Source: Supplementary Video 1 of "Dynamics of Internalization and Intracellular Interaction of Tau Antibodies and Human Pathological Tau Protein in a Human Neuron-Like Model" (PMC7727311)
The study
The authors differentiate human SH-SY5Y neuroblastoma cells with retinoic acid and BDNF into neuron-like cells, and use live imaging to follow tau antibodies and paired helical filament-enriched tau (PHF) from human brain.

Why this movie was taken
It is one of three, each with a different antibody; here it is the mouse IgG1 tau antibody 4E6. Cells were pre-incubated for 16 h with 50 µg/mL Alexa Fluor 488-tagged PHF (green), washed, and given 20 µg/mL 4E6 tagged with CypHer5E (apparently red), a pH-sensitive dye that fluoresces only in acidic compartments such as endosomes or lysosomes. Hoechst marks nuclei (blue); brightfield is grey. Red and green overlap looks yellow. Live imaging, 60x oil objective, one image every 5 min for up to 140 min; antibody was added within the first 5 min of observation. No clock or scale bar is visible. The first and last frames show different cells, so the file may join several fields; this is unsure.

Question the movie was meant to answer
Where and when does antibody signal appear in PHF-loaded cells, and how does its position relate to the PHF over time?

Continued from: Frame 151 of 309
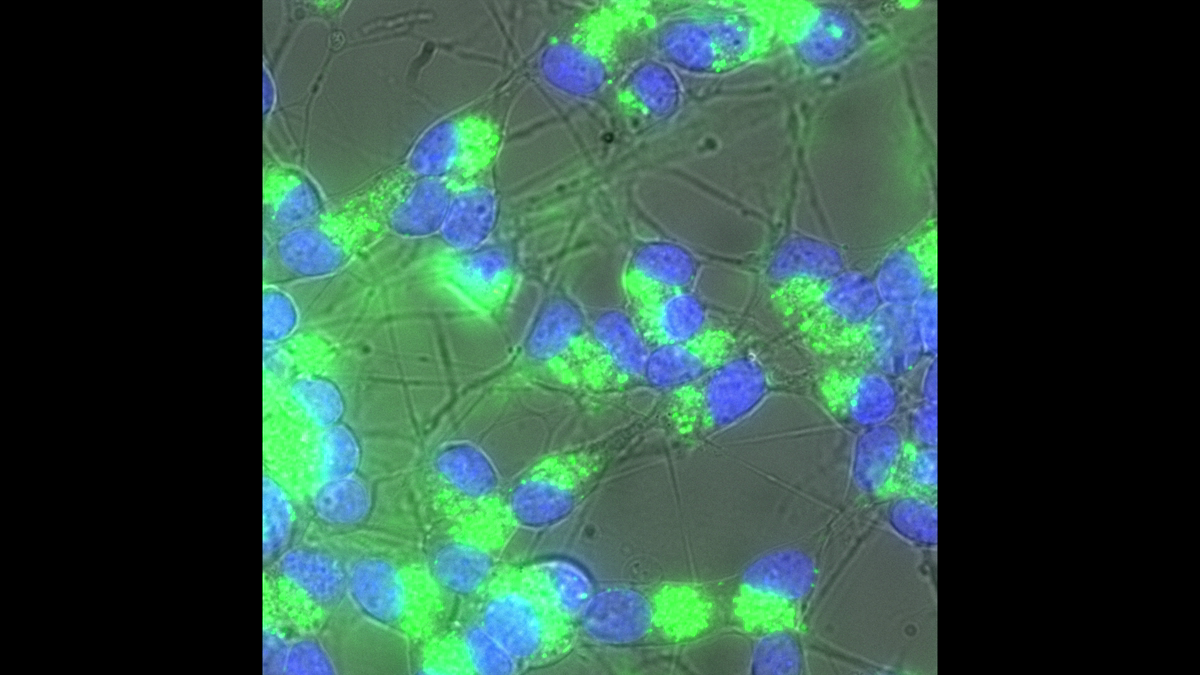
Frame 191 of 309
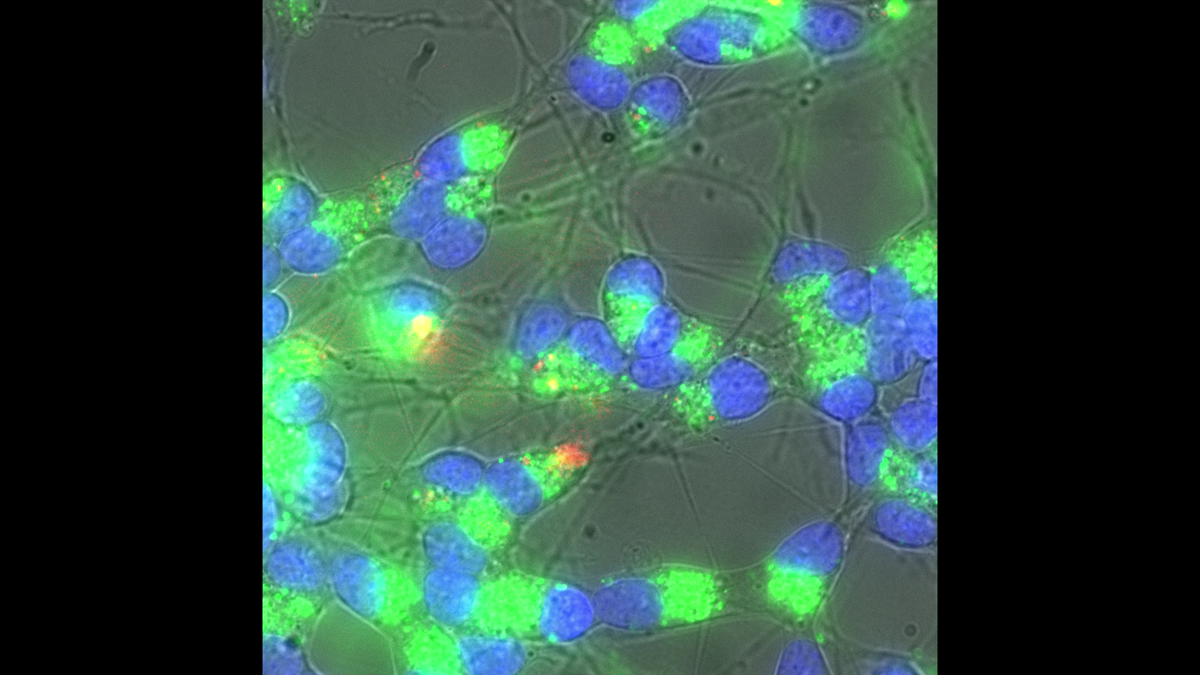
These cells have begun to accumulate 4E6 in acidic compartments, the first clear CypHer5E signal in this field. It starts probably about 65 min in, as a few spots at the edge of the rounded cell's PHF mass, with one small spot in a cell of the uppermost group. It then appears as faint grains at the process-facing end of the elongated cell's cap, which grow over the next steps into a bright patch. By now, probably near 80 min, puncta also light up in the central cluster and several other cells, while many heavily loaded cells show little or none.

Some puncta overlap PHF, so antibody may be reaching PHF-holding endolysosomes, though overlap in one plane cannot prove a shared vesicle. The elongated cell's patch lies mostly beside its PHF, suggesting a separate acidic pool, perhaps newly endocytosed antibody that has not yet merged with older cargo. The latest rise is abrupt and comes with background speckle, so display scaling may exaggerate it. The rounded cell also pulls away from the trio above.

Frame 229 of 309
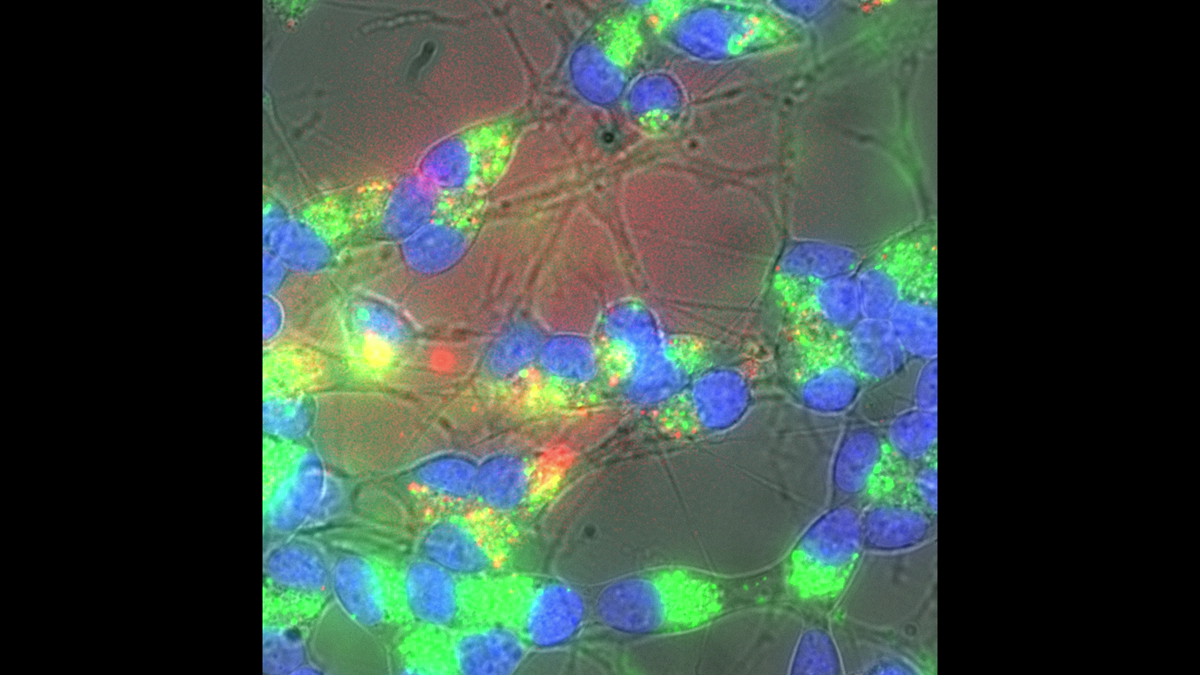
The cells are accumulating 4E6 in acidic compartments more widely. Over three new acquisitions, to probably about 95 min into this field, CypHer5E grains spread among the PHF puncta in the upper-left trio, the central group and the cells to its right. The rise is modest at first and sharpest in the last two steps. A glow also rises over the cell-free centre but hardly over the outer areas, so out-of-focus light, residual dye fluorescence or uneven illumination probably inflates the increase; the discrete grains are stronger evidence.

In the elongated cell, a CypHer5E patch persists at the tip, but overlap now extends into its PHF cap. This is consistent with newer endosomes meeting or fusing with PHF-holding endolysosomes, though mere crowding could look similar. The densely loaded bottom row stays nearly free of signal, so PHF load alone does not predict antibody uptake.

Some acidified 4E6 lies without PHF. A small cluster lights up among the processes joining the central and right-hand groups, perhaps in a neurite swelling. A rounder body appears beside the rounded cell and then lies farther away as that cell retreats, perhaps shed material or a defocused vesicle in a neighbouring process.

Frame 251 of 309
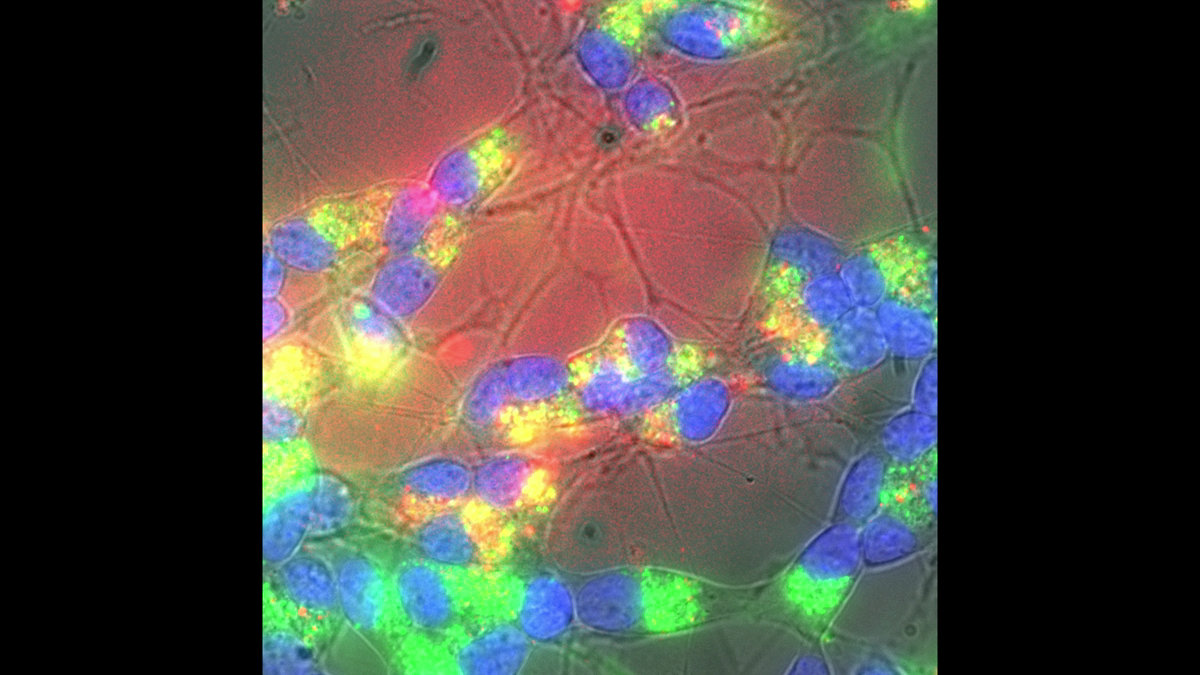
The cells now hold acidified 4E6 largely within the same perinuclear regions as their PHF, as expected if newer endosomes are reaching PHF-holding endolysosomes. Over three acquisitions, to probably about 110 min, overlap becomes denser in the central group, the trio and the right-hand cluster. In the elongated cell, the smooth CypHer5E patch at the tip persists through all three steps while the PHF cap slides across part of it. The overlap there rises, but the patch's outer edge stays PHF-poor, so stacking of two pools explains it at least as well as fusion. The cell-free glow brightens too, and a general tint over nuclei with it, so part of the apparent gain is background. A stronger tint over the trio's middle nucleus is local and probably comes from antibody-filled vesicles above or below it.

The dense bottom row still shows few CypHer5E grains despite that rise, so its cells probably take up or acidify less 4E6.

The last step also brings abrupt movement: the trio's lowest nucleus, already drifting, slides faster toward the rounded cell, and the central nuclei rearrange beneath a still-attached process, consistent with contractile tension. The PHF-free body blurs into the rounded cell's edge, then stands apart again, so focus or overlap partly sets its visibility.

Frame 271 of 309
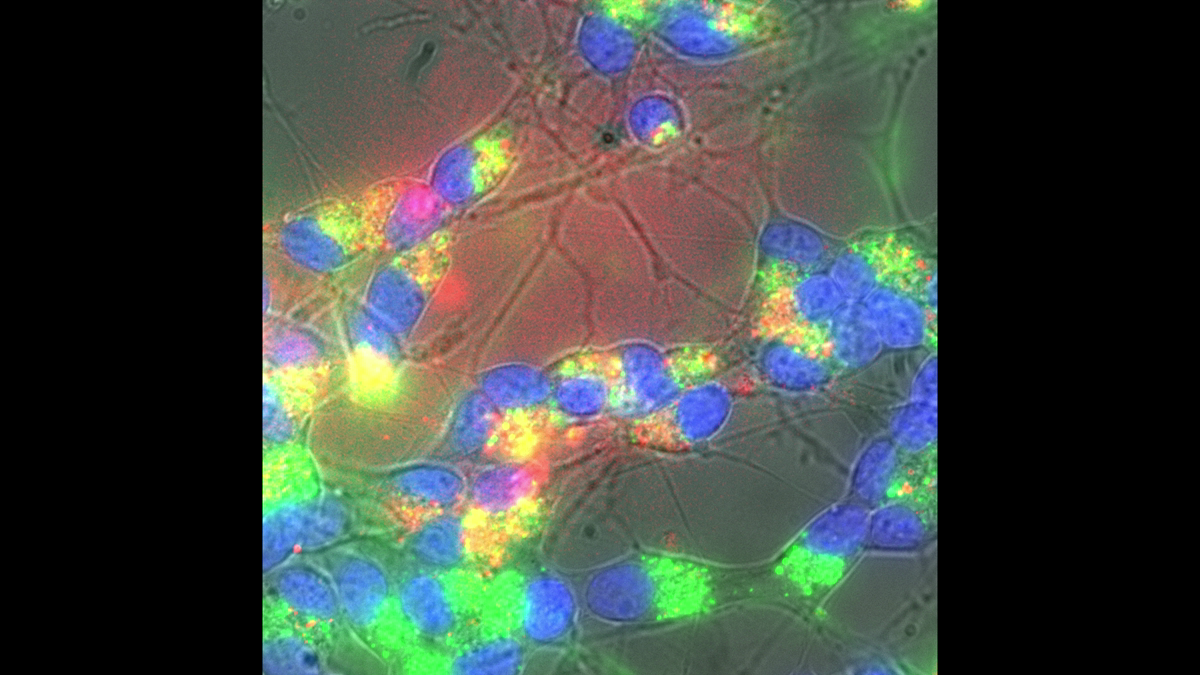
These cells keep acidified 4E6 mainly in the perinuclear regions holding PHF, and the latest image strengthens that reading. Over two acquisitions, to probably about 120 min, the cell-free glow and the tint over most nuclei finally fall, yet discrete CypHer5E grains persist among PHF in the trio, central and right-hand groups. In the lower-right cell of the central group they even dominate its spreading cap. Background therefore cannot explain the granular signal, though it inflated earlier brightness. The densely loaded bottom row still shows few grains, so its low uptake or acidification looks persistent.

The elongated cell's antibody patch separates from its PHF again and now lies beside and partly over the nucleus, with the PHF puncta on the far side. Its earlier overlap was therefore largely stacking, not lasting fusion. The trio's middle nucleus also stays strongly covered, probably by antibody-filled vesicles out of focus.

The cells also keep remodelling: the central group's domed outline flattens, probably as tension rearranges its cell bodies, and the trio's lowest cell meets the rounded one. Near the top, a small cell separates from its neighbour and rounds up, perhaps losing adhesion. The PHF-free body shifts beside the trio's lowest cell, probably loosely attached or inside a mobile process.

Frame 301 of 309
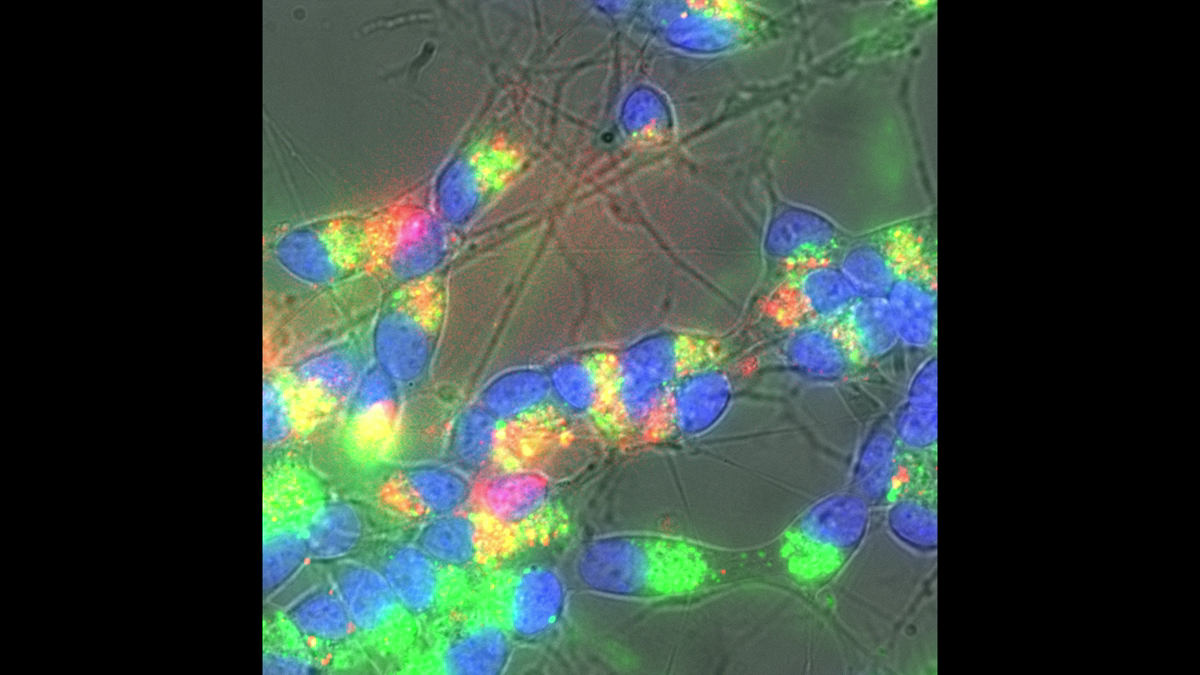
These cells keep acidified 4E6 in their PHF-rich perinuclear regions, but the two signals do not overlap completely. Over three acquisitions, to probably about 135 min, the cell-free glow rises briefly and then fades to near its early level, while CypHer5E grains stay bright in the trio, central and right-hand groups. A compact antibody-rich cluster stands out from PHF at the right-hand group's near edge, and a CypHer5E patch appears between the rounded cell's nucleus and its PHF mass. In the elongated cell, antibody signal now covers the nucleus, as it does the trio's middle one; with the background faded, this is probably a PHF-poor pool of vesicles lying above or below the nucleus. The small PHF-free cluster among the processes between the central and right-hand groups also persists. Endolysosomes therefore probably hold differing mixtures of the two cargos.

The bottom row remains PHF-rich with few antibody grains. Between two of its cells, PHF puncta and one or two CypHer5E grains lie along the connecting process, consistent with transport along microtubules but not proof of transfer.

The trio's lowest cell elongates toward the rounded one, its PHF cap trailing. The small upper cell becomes teardrop-shaped, weakening my suggestion that it was losing adhesion. The PHF-free body beside the trio disappears at the first step, probably drifting away or leaving focus.

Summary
These neuron-like cells gather internalized PHF tau in perinuclear compartments, probably endolysosomes, and later accumulate 4E6 in acidic compartments in the same region. The first field (frames 1-30, three acquisitions) shows PHF only and may be a baseline. From frame 31, different cells form what is probably the main series, 28 images at ten frames per 5 min; the times below rest on that inference. For about an hour, PHF vesicles rearrange and cell bodies slide together or apart, mostly keeping their PHF caps, while no CypHer5E signal appears. Acidified 4E6 first shows at about 65 min, chiefly in the rounded cell, then at the elongated cell's tip; it reaches several groups by 80 min and becomes dense among PHF by 110 min. At 135 min, it remains granular while the background has faded. The lag probably combines uptake, vesicle maturation and the build-up needed for detection. Cells differ strongly: the PHF-rich bottom row acquires few antibody grains. PHF signal falls by about 17% before antibody spreads, but Hoechst falls equally, so bleaching is likely and clearance is not shown.

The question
The movie answers this partly. Acidified 4E6 appears in perinuclear cytoplasm from about 65 min (first clear by frame 191) and spreads through several PHF-loaded groups (frames 229, 251). Roughly 55-80% of the antibody-grain area lies on PHF, which covers only about 20-35% of the field. In the companion movies the same measure gives at most about 3% for 6B2 and 13% for control IgG1, so the overlap is not a general property of internalized antibody. Earlier work also found 4E6 inside neurons with previously added PHF, after receptor-mediated uptake (PMC5006503), although there 6B2 overlapped too. Some signal stays beside PHF: the elongated cell's patch is crossed by PHF, then separates again (frames 251, 271). Overlap in single planes cannot prove a shared vesicle or binding, and CypHer5E cannot reveal non-acidic antibody. Inferred timing, focus and cell-free glow limit onset and extent; PHF brightness does not mask the antibody channel. Each antibody is one field and PHF-free cells are missing, so dependence on PHF is untested.

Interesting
The PHF-rich bottom row holds little acidified 4E6 (frames 229, 301). Heavy cargo might slow uptake or acidification, or these cells may have fewer receptors or less antibody access. The difference is fairly certain, the cause unknown. Antibody carrying a pH-insensitive dye, with LysoTracker and varied PHF doses, would separate these.

Antibody-rich, PHF-poor clusters persist beside mixed ones, as in the right-hand group and over the elongated cell's nucleus (frame 301). Cells may keep partly separate endolysosomal pools, or PHF label may dim through degradation. I am moderately sure of the separation. Rab5, Rab7 and LAMP1 markers with confocal z-stacks and faster vesicle tracking could test it.

A PHF-free antibody cluster lies among the processes between the central and right-hand groups (frames 229-301), and PHF puncta with one or two CypHer5E grains lie along a bottom-row process (frame 301). Neurites may take up antibody themselves or carry both cargos; transfer between cells is speculative. Faster imaging, nocodazole, and co-culture of PHF-loaded cells with marked unloaded cells would test it.

